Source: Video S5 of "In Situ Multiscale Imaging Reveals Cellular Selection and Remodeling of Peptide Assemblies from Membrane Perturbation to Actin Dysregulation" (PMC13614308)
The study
The authors treat cultured human osteosarcoma cells (Saos-2) with NBD-L4pY, a small synthetic phosphopeptide that self-assembles and can be dephosphorylated by alkaline phosphatase, and use electron and light microscopy to ask what structures it forms around and in cells and how cells respond.

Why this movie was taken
It is part of a set following organelles with live probes during peptide exposure. Green is most likely the peptide's NBD fluorophore, which is aggregation-sensitive; peptide probably stays in the medium during imaging. Red is most likely a lysosome probe. Peptide dose is not stated for this movie (400 µM in most cell experiments). Single panel, fluorescence; printed clock 0.3 to 30.0 min, 100 frames, about 0.3 min apart. Scale bar 10 µm.

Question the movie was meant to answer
Where is the peptide signal over time, and do the number, appearance or movement of the red-labelled structures change during exposure?

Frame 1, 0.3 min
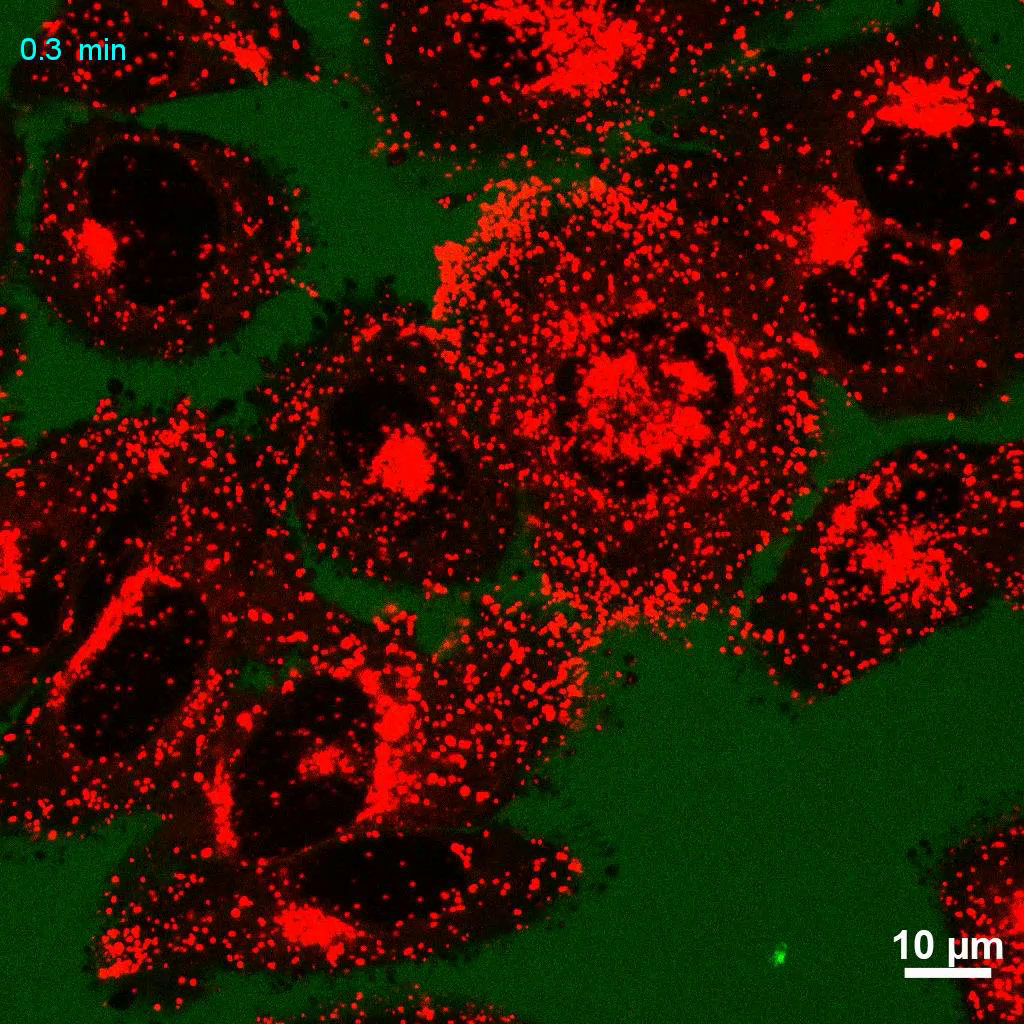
These Saos-2 osteosarcoma cells are meeting a phosphopeptide that has not visibly entered them. NBD-L4pY fills the medium with diffuse fluorescence, while cytoplasm and nuclei stay dark, so the plasma membrane still largely excludes it. Small dark knobs fringing several cells are probably protrusions or blebs that also exclude peptide. One bright speck in the open medium may be a preformed aggregate.

Saos-2 cells are known to carry abundant alkaline phosphatase on their outer surface. Removing the phosphate makes such peptides less charged and more prone to assemble, so assemblies could form at the membrane and then stay there or be taken up by endocytosis. NBD brightening would report that aggregation.

The other probe most likely marks lysosomes, acidic compartments that receive endocytosed cargo and travel along microtubules. They already show a typical two-pool layout: a dense cluster beside most nuclei, probably near the microtubule-organizing centre, and many separate puncta out to the cell edge. The large central cell also has puncta crowded at one margin, where a mixed signal probably reflects thin cytoplasm overlapping peptide-filled medium rather than uptake. Puncta over nuclei probably lie above or below them. This frame is the baseline for peptide location and lysosome number; movement needs later frames.

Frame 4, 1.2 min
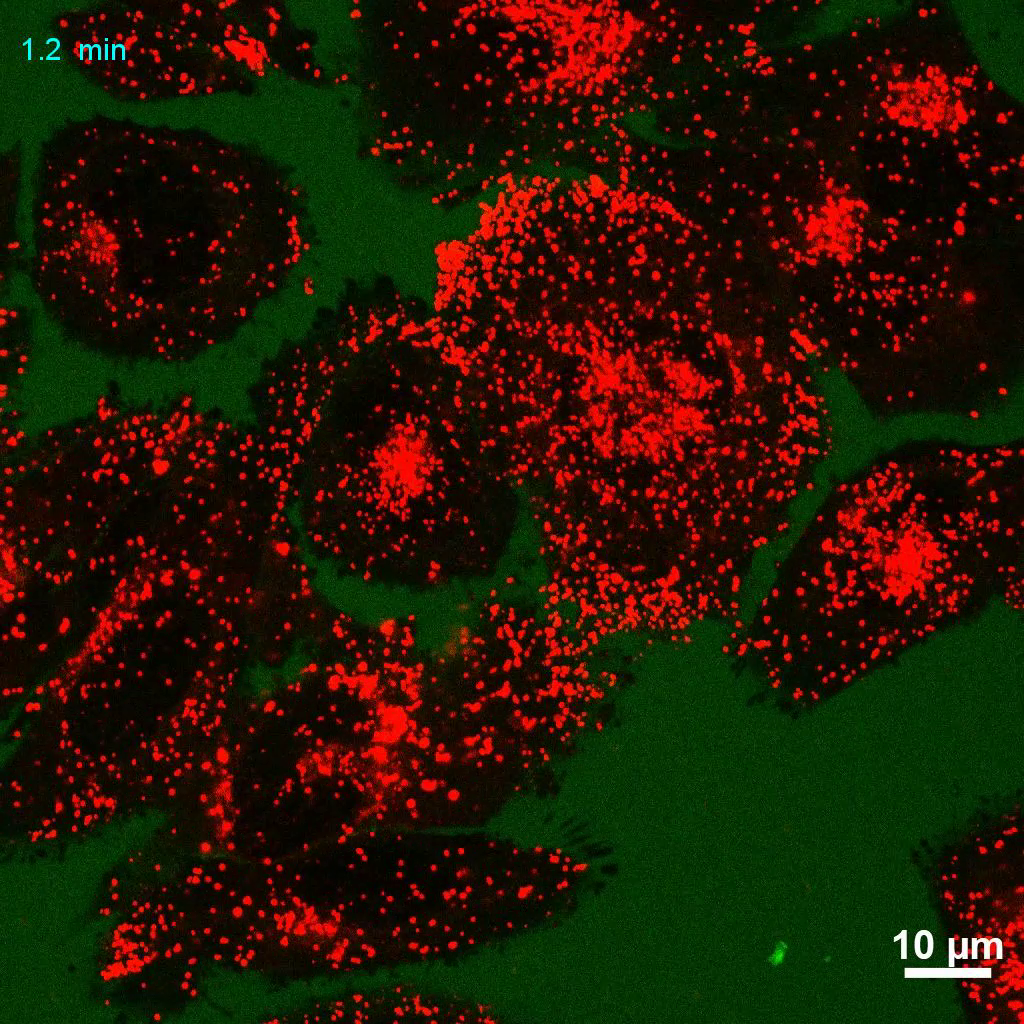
The lysosomes probably have not dispersed in this first minute, even though the dense juxtanuclear clusters loosen into separate puncta. All cells change together and steadily, while nuclear shadows fade and puncta appear beneath them, which fits the optical section sinking toward the coverslip and cutting the cluster's sparser underside. Some dimming of the probe, by bleaching or loss of acidity, cannot be excluded, but individual peripheral puncta remain bright. Lysosome number therefore cannot be compared with baseline.

This lower plane shows how the cells hold the substrate: the spindle-shaped cell extends fine, radiating fingers from its tip, probably filopodia or retraction fibres. Some of the earlier dark knobs there were likely parts of these protrusions rather than blebs.

The plasma membrane still excludes NBD-L4pY, with no bright rim or intracellular signal to indicate assembly. At the large cell's crowded margin, the mixed signal has mostly resolved into lysosome puncta over dark cytoplasm, supporting overlap with medium rather than uptake.

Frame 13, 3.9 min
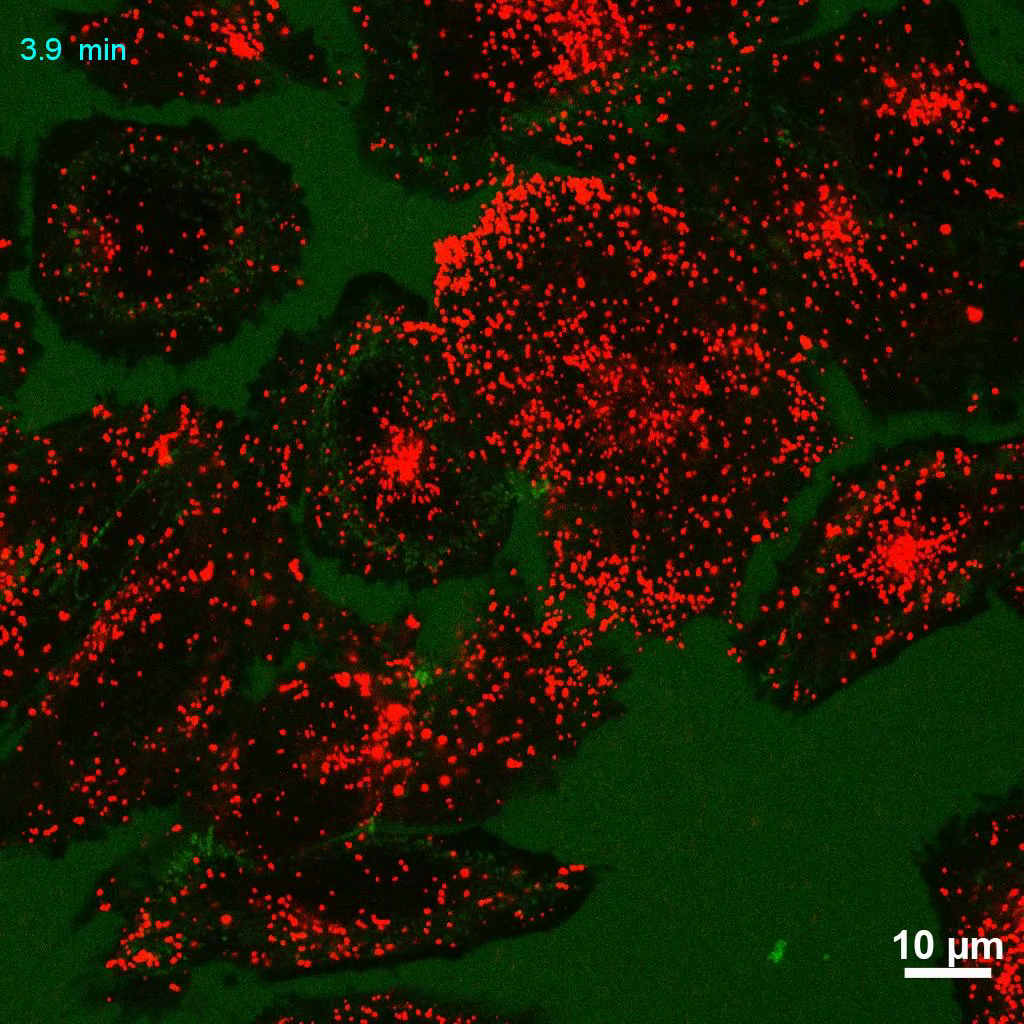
NBD-L4pY is beginning to collect at the cells. From about 2.7 min, faint fluorescent specks build up across several cells while the medium hardly changes, so this is local enrichment rather than a brighter bath. They form loose rings around the dark nuclear regions of two rounded cells, brighter patches at cell contacts and beside the spindle-shaped cell, and fine streaks in the lower-left cells. Assembly after dephosphorylation at the surface fits this patchy pattern, and narrow clefts could retain the product. One plane cannot separate membrane-bound peptide from early uptake, and a sinking focus may be revealing material beneath the cells.

Most of this signal does not overlap lysosome puncta, so lysosomal delivery is not evident. The large cell's central lysosome cluster keeps thinning and blurring, whereas its crowded margin stays dense; this still favours focus change over general lysosome loss.

The middle cell now shows a smooth lobe at its upper edge, probably a spreading lamella, and the spindle cell's fingers have largely disappeared, through retraction or loss of focus.

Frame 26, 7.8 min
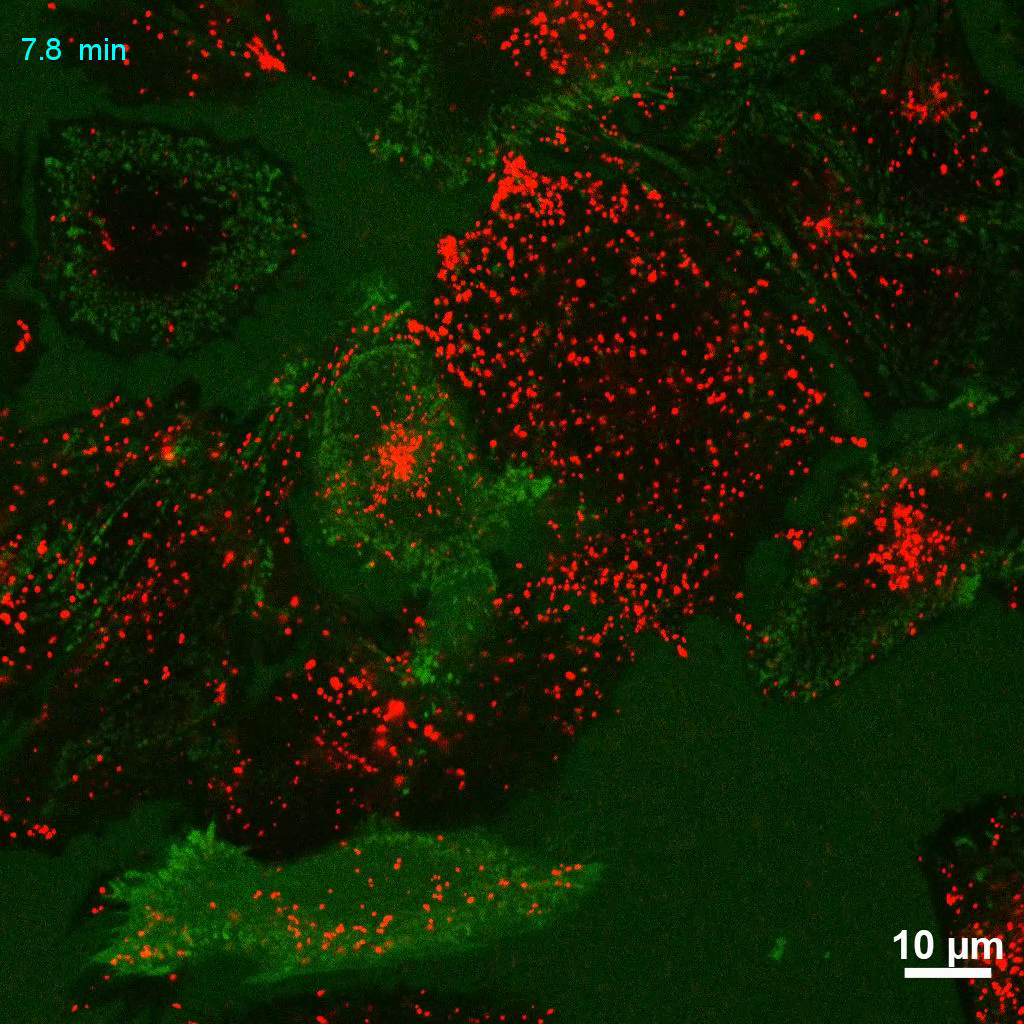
NBD-L4pY now marks two cells far more strongly than their neighbours, so association depends on the individual cell. The spindle-shaped cell brightens first, from about 5 min near its peptide-rich end, and by 6.6 min outshines the medium throughout, including its formerly dark nuclear region. The middle cell's nuclear region passes medium level at about 7.5 min. Because the medium dims meanwhile, this is local gain. Assembly on the membrane, perhaps tracking each cell's phosphatase activity, would explain the bright finger-like deposits at the cell contact. The smooth fill could be a coat beneath the cell or peptide in the cytoplasm after the membrane became leaky; this plane cannot decide.

Lysosomes slow down as these two cells fill. In the spindle-shaped cell, the share of puncta that stay within about a quarter of a micrometre over 0.9 min rises from one fifth before 4.5 min to about three quarters by 7.5; in the middle cell it passes one half. In the large cell, imaged in the same plane, it remains near one fifth. Transport therefore probably stalls cell by cell, perhaps through ATP loss or cytoskeletal damage. The puncta remain discrete, without evident release of probe. Fewer are visible everywhere, which focal sinking or bleaching could explain.

The rounded cell stays speckled around a dark centre, and streaks strengthen in other cells, perhaps along ventral folds or adhesions. The large cell remains mostly dark.

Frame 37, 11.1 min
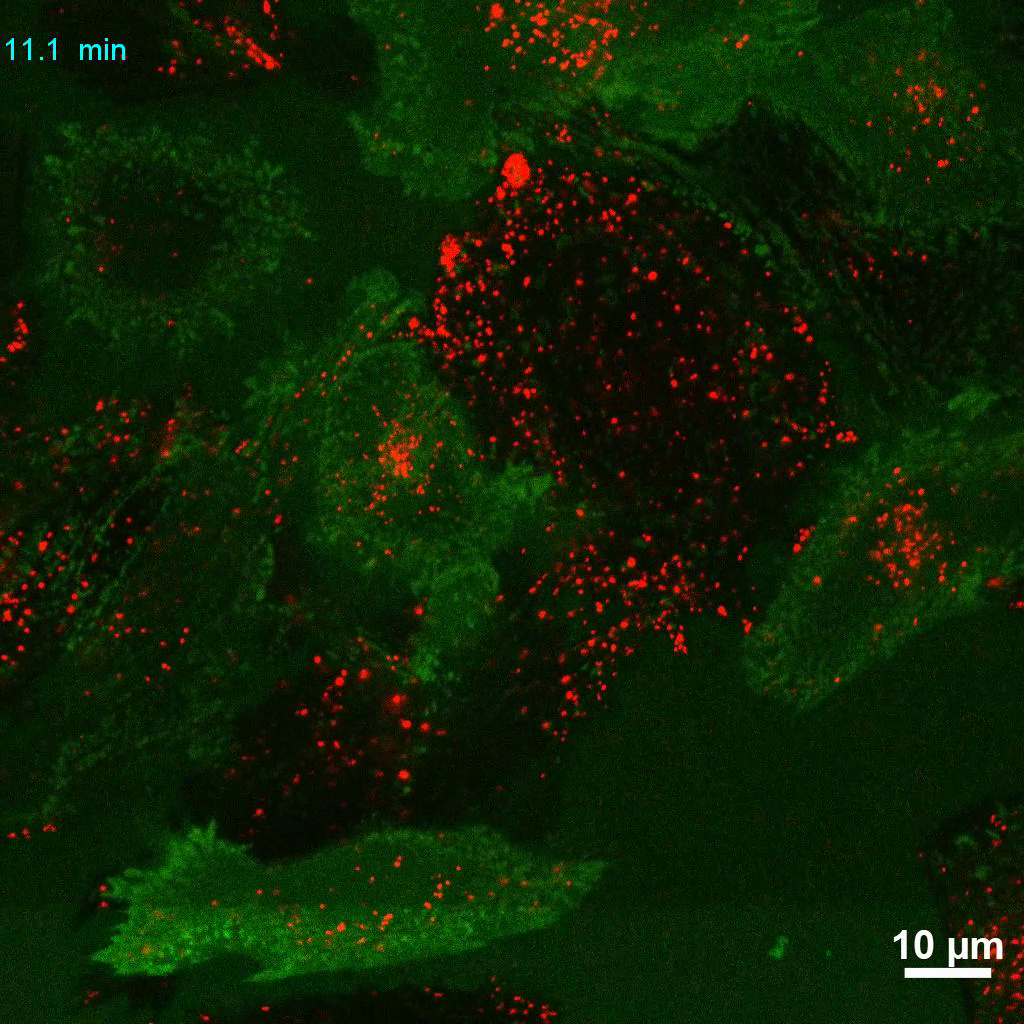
Cells are crossing one by one from excluding NBD-L4pY to holding it throughout their outline. The right-hand cell, speckled at 7.8 min, fills gradually until it exceeds the medium. The rounded cell begins the same change: its dark outer margin reaches medium level by about 9.6 min, and its dark centre then rises from half of medium level to nearly equal it between 9.9 and 11.1 min, while its peripheral specks stay discrete. The upper-right cell stays mostly dark until about 10.5 min, then brightens broadly within roughly half a minute, while a neighbouring dark wedge and the large cell remain largely unfilled. This abrupt, cell-by-cell gain without matching lysosome labelling argues against slow endocytic uptake. A plasma membrane turning leaky would explain it, but rapid assembly of a coat beneath the cell remains possible in this plane.

Lysosome puncta become fewer or dimmer in both filled and unfilled cells. The peptide signal in the open medium also drops from 8.7 min, so changed focus or detection probably contributes. Puncta remain discrete. At the large cell's margin, lysosomes strung along the edge gather by 8.7 min into a compact mass about 3-4 µm across, probably tighter clustering, although fusion cannot be excluded.

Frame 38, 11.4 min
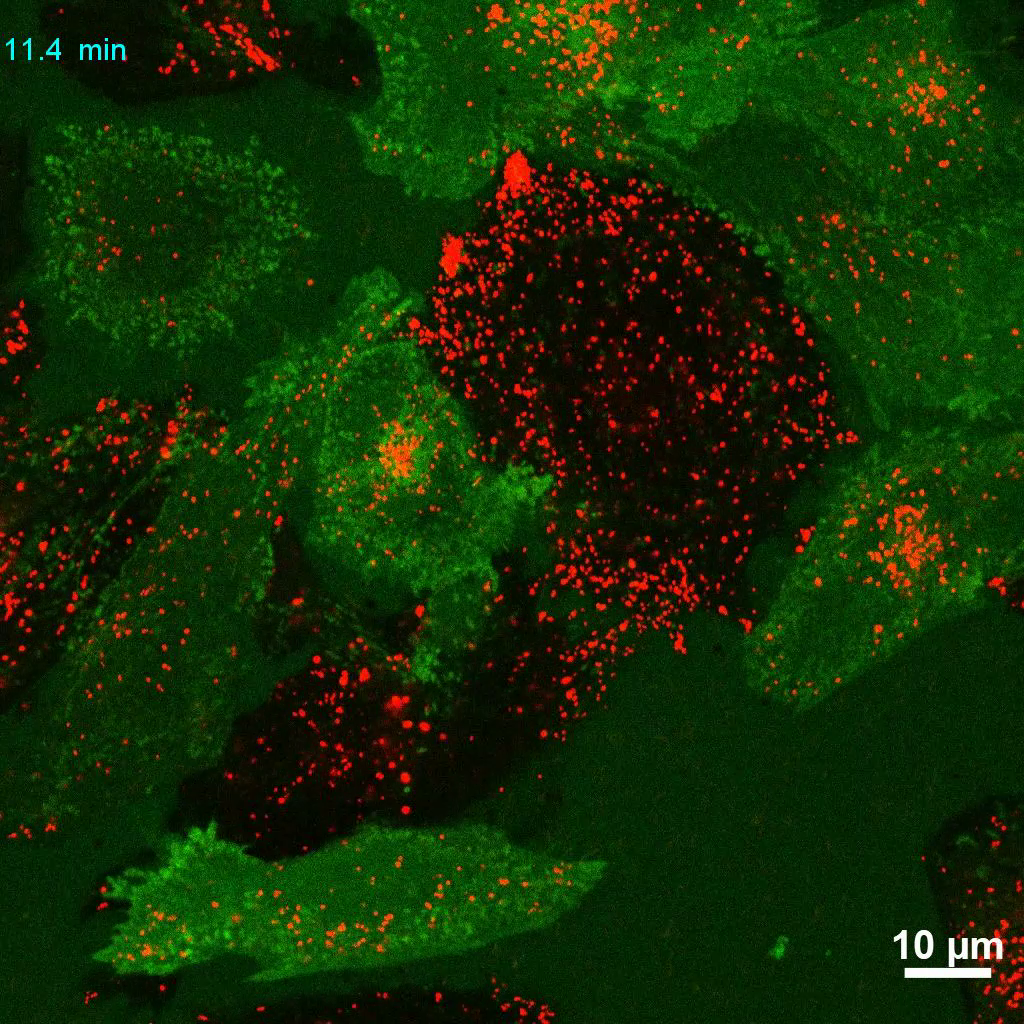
The cells now separate into two clear groups: some hold NBD-L4pY across their whole area, while others still exclude it. The large cell, the dark cell above the spindle cell and the cell at the upper-left edge stay nearly peptide-free beside filled neighbours. The cell on the large cell's right flank, dark and streaked at 11.1 min, more than doubles in signal within this one interval and now looks evenly filled, well beyond the roughly one-third gain of the medium. An elongated lower-left cell is also close to or above medium level. Peptide spread through cells with leaky membranes would fit. The shared part of the gain is not biological: both probes sharpen or brighten in one step that starts partway through the previous scan, indicating refocusing or changed detection.

Many lysosome puncta reappear in filling and excluding cells alike, and juxtanuclear clusters look denser, so the earlier decline was mostly optical rather than loss of lysosomes. The large cell's marginal lysosomes still form a compact mass, now with more separate puncta resolved around it. Puncta in filled cells remain discrete; their shifted hue fits overlap with peptide haze, not proven lysosomal delivery.

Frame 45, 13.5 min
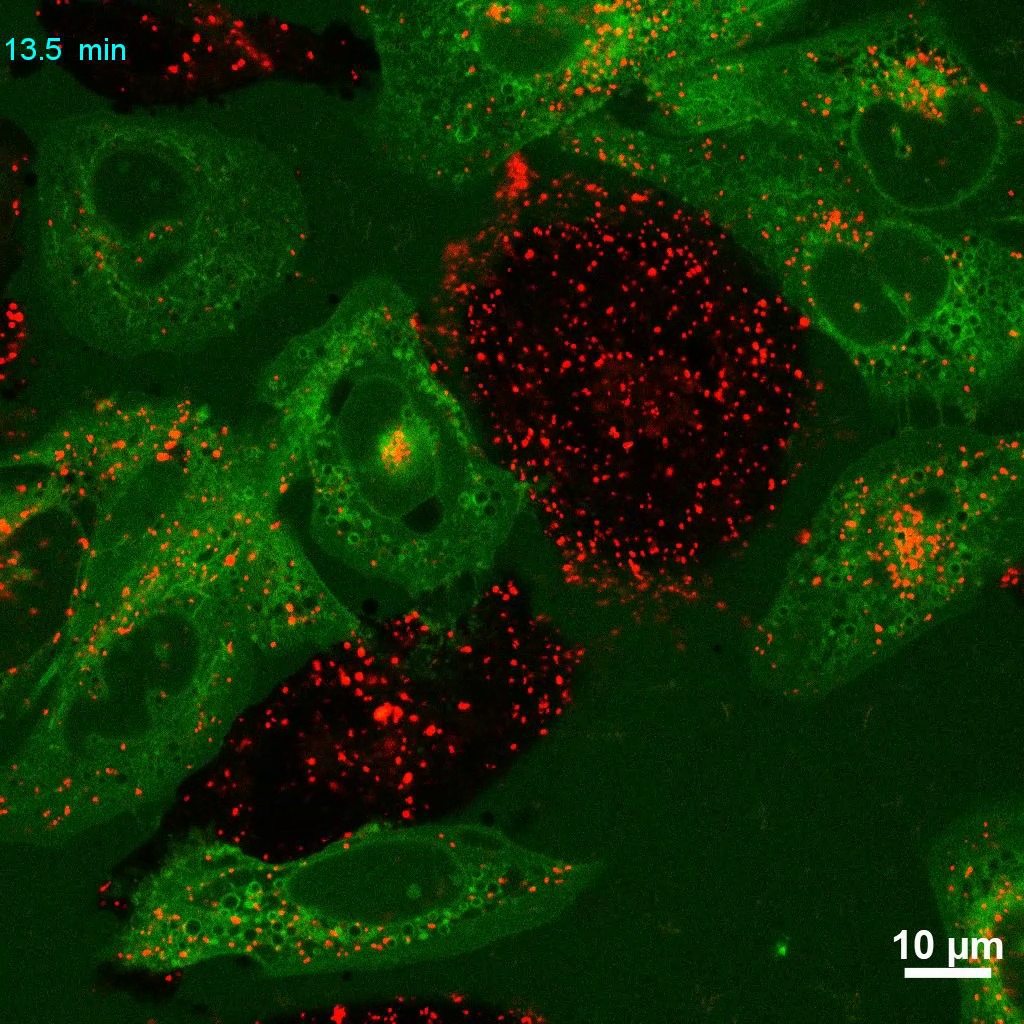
NBD-L4pY is now inside the filled cells, because an optical section that rises by about 12.0 min cuts through their middles. Peptide marks the cytoplasm, nuclear envelopes and rims of many vesicles with dark lumens, while nucleoplasm is dimmer but far above the black, excluding cells. The coat beneath the cell that I left open therefore cannot explain the fill. Peptide probably enters through a leaky plasma membrane, then binds or assembles on internal membranes, where NBD brightens.

Filling continues cell by cell. The elongated lower-left cell, already near medium level, brightens further by about 12.9 min, as the lower-right cell fills. The left-edge cell leaks in two steps: its interior rises slowly from about 12.3 min, then its cytoplasm more than doubles between 13.2 and 13.5 min, too abruptly for endocytosis. A dark wedge beyond the elongated cell jumps in the same interval and so is probably part of the same cell. Such a sequence would fit a small leak followed by large-scale loss of the barrier. The large cell and the one above the spindle cell still exclude peptide.

Lysosomes stay discrete even in newly filled cells, so entry does not immediately discharge their probe. Most peptide-rimmed vesicles lack that probe; their identity and age are unknown.

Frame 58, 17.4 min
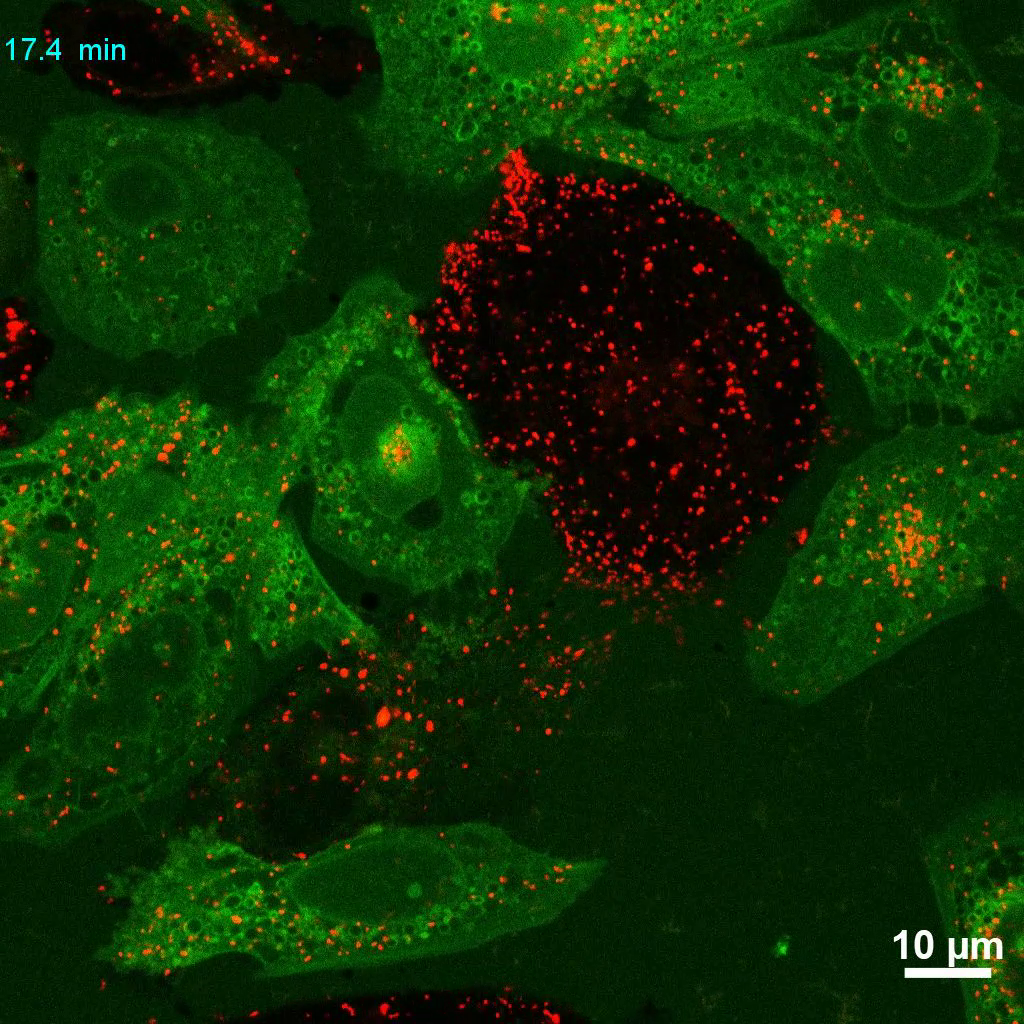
The cell above the spindle cell now loses its barrier to NBD-L4pY. It is still nearly black at 14.7 min, lifts slightly by 15.3 and more clearly by 16.2, and reaches medium level at its right end by 17.4, while its centre, around the nucleus, stays darker. About two minutes of filling, without a bright rim first, fits diffusion through a leaky plasma membrane, with little internal binding yet. The large and upper-left cells still exclude peptide.

Lysosomes in the leaking cell still move: only about a quarter of its puncta stay in place over 0.9 min, much as in the large, peptide-excluding cell. A slow leak therefore does not yet stop transport. Puncta decline by a similar share in both cells, roughly one sixth, so peptide entry causes no selective loss here; a sinking plane and bleaching are enough to explain the fall. The remaining puncta stay discrete.

In the recently filled wedge, dark-lumen vesicles become more numerous and conspicuous by about 15.3 min. In the upper-right cells such lumens visibly widen and crowd together while the nuclear outlines beside them stay sharp, so focus alone is an unlikely cause. Organelle swelling after permeabilization is plausible, though better peptide outlining could contribute. Their lumens still exclude peptide, so internal membranes remain barriers.

